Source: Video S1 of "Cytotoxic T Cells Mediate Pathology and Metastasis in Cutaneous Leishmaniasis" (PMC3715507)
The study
The authors examine what CD8+ T cells do in cutaneous leishmaniasis, using patient samples and mice infected in the ear skin with the intracellular parasite Leishmania braziliensis. Here, Rag1-/- mice, which lack their own T and B cells, were given eGFP-expressing CD8+ T cells and infected with mCherry-expressing parasites.

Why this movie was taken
To watch individual CD8+ T cells together with infected cells. Cells were isolated from ear lesions six weeks after infection and imaged live in a dish at 37°C and 5% CO2 on a spinning disk confocal microscope. Single panel: green is eGFP (transferred CD8+ T cells), red is mCherry (parasites, marking an infected host cell), overlaid on a greyscale image of all cells, including unlabelled ones. Images were acquired every 60 s; the printed clock is hours:minutes:seconds and runs from 00:00:00 to 03:06:36. No scale bar is visible in the frames supplied.

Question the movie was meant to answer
How do a CD8+ T cell and an infected cell behave relative to each other over time, and does the state of either cell change?

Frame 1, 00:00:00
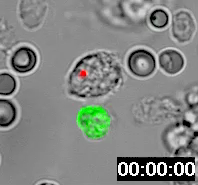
The system pairs a parasite's host cell with a lymphocyte equipped to recognise it. *Leishmania braziliensis* lives as amastigotes inside phagocytes, chiefly macrophages, within membrane-bound vacuoles. CD8+ T cells scan such cells for parasite peptides on MHC class I. In other infections, recognition stops the T cell, builds a synapse and leads to secretion of interferon-γ, which can help macrophages kill parasites, or of perforin and granzymes, which kill the host cell itself. Killing the host need not kill the parasite, so which response occurs matters for disease. Because the Rag1-/- mouse has no T cells of its own, the eGFP cell must come from the transfer.

At the start, the infected cell looks alive: its outline is continuous and its cytoplasm densely granular, with a ruffled margin along one side, as expected of a macrophage, though no marker confirms that identity. One compact mCherry spot lies off-centre inside it, probably one amastigote or a tight cluster. The smaller CD8+ T cell sits just beyond its edge, nearly round, with no drawn-out leading edge or tail and no flattened interface, so I see no established synapse yet. The smooth, dark-rimmed discs nearby are probably red blood cells, and other unlabelled lesion cells surround the pair.

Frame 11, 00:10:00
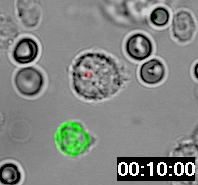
The CD8+ T cell is motile and probing, and has not committed to this target. In the first three minutes it backs off with a blunt lobe still reaching toward the infected cell, then retreats until about one T-cell diameter separates them, turns partway back, and shifts sideways. Meanwhile it changes from round to elongated to wedge-shaped and back to nearly round, now with a small protrusion beside its body. Repeated repolarisation like this fits actin-driven protrusion and myosin contraction. Drifting red cells show that some displacement may be passive, but drift would not reshape the T cell. T cells receiving a strong antigen signal often stop and flatten against the target; this one has not.

The infected cell rounds up somewhat, but keeps its granular cytoplasm and intact outline and moves its ruffles and fine projections around its margin, so it remains active. Its mCherry spot flickers: it is weak at 5 minutes, strong again at 6 and weaker by 10, while staying compact and inside the cell. Recovery within a minute fits small focus changes rather than bleaching, and is not evidence of parasite killing.

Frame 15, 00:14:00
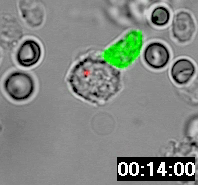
The CD8+ T cell has now engaged the infected cell, but it crawls over the target rather than stopping. It closes the gap within about two minutes, stretches into a crescent along the near margin, then apparently rounds the side nearest the parasite and ends as a wedge pressed against the far side. Covering about half the circumference in two minutes suggests integrin-supported adhesion with rapid actin-driven crawling. Such scanning lets T-cell receptors sample MHC class I over a wide area, though a stable, arrested synapse is not yet evident. Midway, eGFP shrinks to a patch and then vanishes while a crescent-shaped body remains; its full return suggests the cell left the optical section or moved between channel exposures, not that it lysed.

The infected cell keeps its granular cytoplasm, ruffles and intact boundary, becoming only slightly angular, so contact has not visibly damaged it. Its mCherry spot brightens again, making focus or position a better explanation than bleaching for the earlier dimming.

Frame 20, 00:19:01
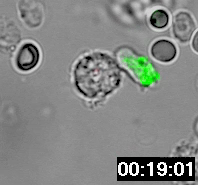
The CD8+ T cell now keeps returning to one sector of the infected cell, staying close without arresting. It stretches along the margin with a forked outer tip, then within a minute draws its body back until little more than a narrow point reaches toward the target. It next spreads into a broad concave interface, rounds up against the cell, and elongates again with only one end touching. This resembles a mobile, kinapse-like contact, in which adhesion holds locally while actin protrusion and myosin contraction keep remodelling the cell. Rounding can accompany T-cell receptor calcium signalling, but here it reverses within a minute, so it is weak evidence of a stop signal. The weak eGFP at the touching end probably reflects a tilt out of the optical section.

The infected cell shows no clear injury: it stays bounded and granular, rounds again, and ruffles mainly on the side away from the T cell. Its mCherry spot fluctuates and ends faint but in place, as it did before recovering earlier, so parasite loss cannot be inferred.

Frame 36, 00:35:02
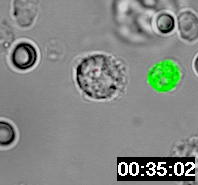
The CD8+ T cell lets go of the infected cell, so the first engagement ends without a lasting synapse or visible killing. It rounds up and keeps brushing the same flank of the target until about 25 minutes, is clearly separate by 26, and at 27 carries a broad protrusion on the side facing away. It then drifts back until only a narrow gap remains at about 29 and 33 minutes, and ends more than half a T-cell diameter away. Adhesion and antigen signal may have been too weak to hold it, although T cells can also release targets after delivering a lethal hit. Its eGFP fills the whole body again, supporting an out-of-section tilt as the cause of the earlier weak end.

The infected cell remains granular and bounded, without clear swelling or collapse, which argues against rapid perforin lysis but not delayed apoptosis. Its ruffles now extend broadly on the side facing the T cell, which may be a response to contact or ordinary macrophage probing. The mCherry spot disappears and returns, so the parasite's fluorescence persists.

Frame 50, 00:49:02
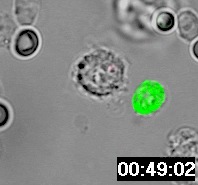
The CD8+ T cell has resumed searching rather than leaving for good, which shows that release did not exhaust or disable it. It elongates, retreats to about a T-cell diameter from the infected cell by 40 minutes, then reverses. At 44 minutes a blunt protrusion points toward the target; at 47 the body is pinched at a waist and advances large lobe first, the smaller lobe probably being its contractile rear. By 49 minutes only a narrow gap remains, with no clear synapse. This return could reflect local chemokine attraction, but a random walk could produce it too.

The infected cell keeps its granular cytoplasm and boundary and sends out pointed projections and ruffles, so delayed death from the first contact is still not apparent. Its mCherry spot fades, reappears and shifts toward the T-cell side. Vacuole transport or rotation of the whole host cell could move it; this single shift does not establish polarisation toward the T cell.

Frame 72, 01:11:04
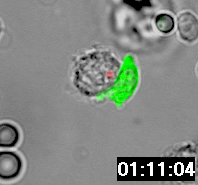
The CD8+ T cell re-engages the same infected cell, after a series of stalled approaches, with a broader contact. It points a tapered front at the target at 51 to 53 minutes but rounds up by 56. It pinches into two lobes at 58, stretches at 61 and comes within a narrow gap at 62, then rounds and backs off again, so it keeps repolarising without catching hold. From 65 it sends lobes toward the target, a narrow tip reaches or nearly reaches its margin by 69 to 70, and by 71 it is moulded around the margin nearest the parasite, with a thin arm following the target's edge. Such spreading probably combines integrin adhesion with actin-driven protrusion. It gives T-cell receptors a wide area to sample, but one crescent resembles the earlier mobile contact and cannot yet show arrest or killing.

The infected cell stays granular and bounded, and extends a small projection near the T cell before contact. Its mCherry spot brightens strongly, then dims, arguing against progressive bleaching or parasite loss. The spot was on this side before the new contact, so this contact did not pull it there.

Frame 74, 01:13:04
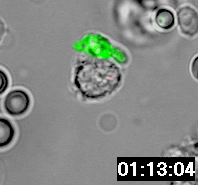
The CD8+ T cell converts its crescent contact into a broad, flat interface, then abandons it within a minute and crawls on, so this is still scanning rather than arrest. At 72 minutes it has withdrawn the thin arm and pressed a wide face against the infected cell beside the parasite, and the target's margin is nearly straight there. By 73 it has moved about a quarter of the way around the target and stretched out, with a pointed probable front and a pinched lobe trailing toward the old contact, probably its uropod. Actin protrusion and rear contraction, with adhesions turning over quickly, would explain both steps. A signal too weak or brief to hold the cell is plausible, but calcium and granule release are not reported here.

The infected cell's flattened side bulges out again, so the deformation was reversible. It remains granular and bounded. Its mCherry spot dims but stays near the vacated side and does not follow the T cell, so host contents are not visibly reorienting toward the contact.

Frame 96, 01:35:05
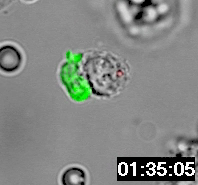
The CD8+ T cell now stays with the infected cell for over twenty minutes and circles it instead of arresting. From 73 to 80 minutes it appears to travel one full lap in a single direction, out over the flank farthest from the parasite and back past the parasite side. It carries on to the far flank by 81, stays around there until 85, then works slowly along the adjoining quarter from 86 to 93, where it spreads into a concave crescent, rounds up on a small contact at 90 to 91 and stretches out again, ending on the far flank with a forked tip. The parasite keeps to one side of its host, so the T cell is travelling around the target, not turning with it. Adhesion has probably outlasted any single contact site, through integrins or repeated receptor signals. At 74 minutes and again around 84 to 86 most of its body loses eGFP and looks refractile, but full signal returns each time, so it had tilted out of section.

The infected cell remains granular and bounded. By 95 minutes its margin opposite the T cell looks finely bumpy and less sharply rimmed, which may be ruffling or focus; blebbing is not established. Its mCherry spot vanishes and recovers, so parasite loss is not shown.

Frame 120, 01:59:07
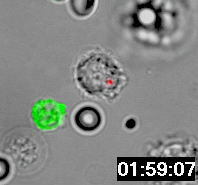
The CD8+ T cell ends its second and longer engagement, again without a lasting synapse or visible killing. It holds broad contact with the parasite side from about 97 to 100 minutes, flat-faced at 99, but by 103 it is on the opposite flank, thin and refractile with little eGFP, probably out of section again. By 107 it stretches away with its narrow end, perhaps a uropod, still near the target. It rounds up beside the target at 109 to 112, is clearly detached by 113, and backs off about a T-cell diameter by 115. By 117 to 118 it has returned to within about a quarter of a T-cell diameter of another flank, then withdraws slightly, so it remains interested without re-engaging. The flat interface thus did not mature into arrest; adhesion or receptor signalling may have decayed, though delivery of a lethal hit cannot be excluded. A second eGFP-positive cell briefly enters the field's edge, so tracking this T cell relies on its continuity beside the target.

The infected cell remains bounded and granular. By 119 minutes it has a ruffled, pointed bulge on the side away from the T cell, resembling protrusion more than apoptotic blebbing. Its mCherry spot is lost at 97 to 98 and again around 116, but is bright in between and afterwards.

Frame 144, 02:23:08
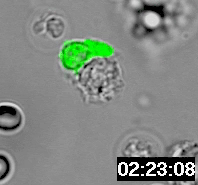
The CD8+ T cell starts a third engagement with the same infected cell and again circulates around it instead of arresting. Still detached at 123 minutes, it reaches the margin with a narrow tip at 124, and by 127 it straddles the far margin with two tips. Between 126 and 135 minutes it travels almost a full lap around its host, then reverses and returns most of the way by 143, when it moulds a concave face around the target, its rounded body probably holding the nucleus and a smooth, eGFP-dense lobe reaching along the margin. Such steady circling followed by reversal suggests a polarised cell that renews adhesion at its front and can repolarise while attached. From 138 to 142 minutes its body is refractile on the target with little or no eGFP, probably tilted out of section, since eGFP returns.

The infected cell remains granular and bounded more than two hours after first contact, making a lethal hit then less likely. Its far edge is ragged, which fits ruffling but could be early damage. The mCherry spot sits in a pale, vacuole-like area at 127 minutes, is undetected from 130 to 136, and reappears faintly around 137 to 140, so parasite loss is unproven.

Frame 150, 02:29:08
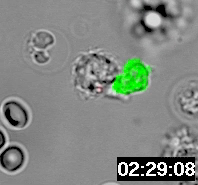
The CD8+ T cell crawls across the body of the infected cell as well as around its rim, still without arresting. At 144 minutes it stretches along one flank, and by 145 it draws into a small, dense rounded form there. At 146 a bent, refractile, eGFP-negative body lies draped over the target, and by 147 that body has reached the opposite flank. There eGFP returns in traces, then fully by 149, with a broad lobe pressed against the host cell. This sequence strengthens the view that the earlier eGFP losses were the T cell climbing above or below the optical section, not lysing. Such rapid crossing probably needs integrin adhesion that turns over quickly ahead of a contracting rear.

The infected cell stays granular and bounded. Its ragged edge smooths by 144 minutes and later becomes fringed again, favouring ruffling over early damage. The mCherry spot reappears at 147 and persists faintly through 149 near the new contact, so the parasite, or at least its fluorescent protein, is still there.

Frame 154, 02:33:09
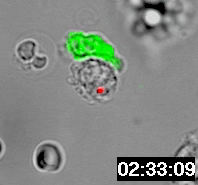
The CD8+ T cell forms another broad contact beside the parasite, then slides away to the opposite pole of the infected cell, so close apposition still has not produced arrest. By 150 minutes it pulls in and extends two short protrusions away from the target. At 151 it presses a wide face that straightens the host margin, with a thin tip following that margin. It stretches along the flank behind this tip at 152, and by 153 wraps the far pole, a narrow, dimmer end trailing like a uropod. Probably adhesion renews at the front while myosin retracts the rear.

The infected cell remains bounded and granular, but at 153 its flank away from the T cell carries small rounded bumps rather than fine fringes. These could be early blebs from a damaged cortex, though ruffles seen at another focus would look similar; whether they persist will decide. The mCherry spot brightens sharply in place, too fast for new protein synthesis and more likely a focus change, so the parasite's fluorescence clearly persists.

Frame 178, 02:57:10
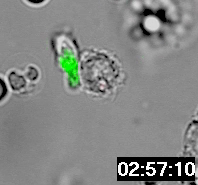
The CD8+ T cell extends its third engagement to more than fifty minutes, its longest so far, by circling the infected cell in one direction and then the other. At 155 to 157 minutes it is partly refractile on one flank as it tilts out of section. By 161 it cups the parasite side with an arm on each side of a rounded body. At 165 a broad concave face lies near that sector again, but it has not paused there: in the four minutes between it was seen in turn on the opposite flank and over the far pole, apparently completing most of a lap. It then reverses and travels about one lap the other way by 173, and turns back once more by 177. Adhesion therefore keeps it attached while actin-driven crawling continues. Weak or intermittent receptor signals could explain the lack of a stop, but mouse CD8+ T cells also keep crawling on strongly stimulating surfaces in a dish [PMC5775504], so crawling does not show that antigen is weak or absent.

The infected cell loses the rounded bumps by 157 and later shows only fine fringes, so they were more likely ruffles than lasting blebs. It stays bounded and granular, with no visible lysis. Its mCherry spot stays bright to 159, fades by 161 and partly recovers several times within the same region, ending faint in a pale, vacuole-like area; focus remains the likelier cause than parasite killing.

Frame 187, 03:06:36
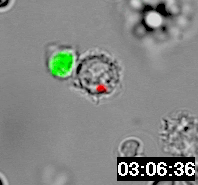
The CD8+ T cell ends the movie slowed on one flank of the infected cell, though arrest is not established. It stretches to a waisted form at 178 minutes and by 179 is joined to the target only by a narrow neck, so the engagement nearly breaks. It then draws into a rounded body facing the target with a narrow tail, probably its uropod, pointing away. At 181 and 182 a narrow gap shows, and from 183 it is compact and round beside the same flank. For these eight minutes it moves about half as fast as while circling. It also kept to one flank in the first engagement and rounded up before letting go, so this may be slackening contact as easily as stronger receptor signalling, and the recording stops before this can be tested.

The infected cell remains bounded and granular. Dark arcs along its margin near the T cell resemble those seen earlier when no T cell was attached, so they are not evidence of a response to contact. Its mCherry spot recovers brightly in place, away from the contact, so the earlier fading was not parasite loss. Over three hours, repeated contact produces no visible lysis. In a companion recording a T cell stayed round on one spot for almost an hour before its target abruptly blebbed, so later death cannot be excluded; cytokine effects are also untested here.

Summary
A CD8+ T cell can recognise a parasitised phagocyte through peptide on MHC class I, then stop and secrete cytokine or kill. Here the eGFP T cell mostly patrolled. It began beside a granular, ruffling, mCherry-positive cell, probably a macrophage (0 min), and backed off. It crawled onto that cell at about 12 minutes, worked one flank, and let go by 26. After several stalled approaches it re-engaged by about 70, circled the target, pressed a broad face on it at 72 and 97 to 100, and was detached by 113. A third engagement began at 124 and lasted with at most brief, narrow gaps to the end: the T cell lapped the host, reversed and lapped again, climbed over its body (144–149), nearly let go at 179, then sat rounded on one flank from 183. Integrin adhesion, actin-driven protrusion and rear contraction probably powered this crawling. Weak antigen signals could explain the lack of a stop, but mouse CD8+ T cells also crawl on strongly stimulating surfaces [PMC5775504]. The infected cell stayed bounded and granular, and its mCherry spot, though often lost for minutes, was bright again at 186.

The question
The movie answers this partly. It shows clearly that the T cell repeatedly contacts and releases one infected cell: separate at 35 minutes, stretched along it at 73, pressed against it at 149, and rounded beside it at 186. The T cell alternates between polarised and rounded forms, so its motile state changes reversibly. The infected cell moves its ruffles and becomes rounder, but no lysis, collapse or lasting blebbing is visible through 186 minutes. Two companion recordings show what death looks like in this system: one target blebs suddenly after almost an hour under a stationary, round T cell, and another comes apart while its T cell shifts around it. Crawling therefore does not rule out killing, and because mCherry remains in the blebbed target, its persistence here does not itself prove that the host is healthy; the intact, ruffling host does that better. Whether the T cell recognised antigen, secreted cytokine or released granules is not shown, nor is later death. One pair, in a dish, cannot show how typical this is.

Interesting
First, engagements lengthened, from roughly 15 to 40 to at least 60 minutes, and in the last two the T cell moved faster on its host (about 0.6 T-cell diameters a minute) than when detached (about 0.3). The host surface may give it traction, while repeated signals might accumulate, or chance might suffice with one pair; low confidence. Many pairs, a calcium reporter, and MHC class I-deficient or uninfected targets would test this.

Second, the mCherry spot moved from the host's side at the start, through near its centre at 35 minutes, to the other side by 62 and a third quarter by 149. Much of the second shift happened between 26 and 62 minutes while the T cell was detached, so the T cell need not have rolled the host to cause it; the host may have turned itself or transported the vacuole. Movement is fairly certain, its cause is not. Three-dimensional imaging with nuclear and surface landmarks, with and without T cells, would separate these.

Third, two unlabelled cells drift in within thin, ballooned envelopes, one granular (from about 105 minutes) and one with two condensed lobes (from about 126), suggesting dying cells, the second perhaps neutrophil-like. This could be lesion death or isolation damage; moderate confidence in death, low in identity. Viability dye, a Ly6G label and cultures without CD8+ T cells would test this.

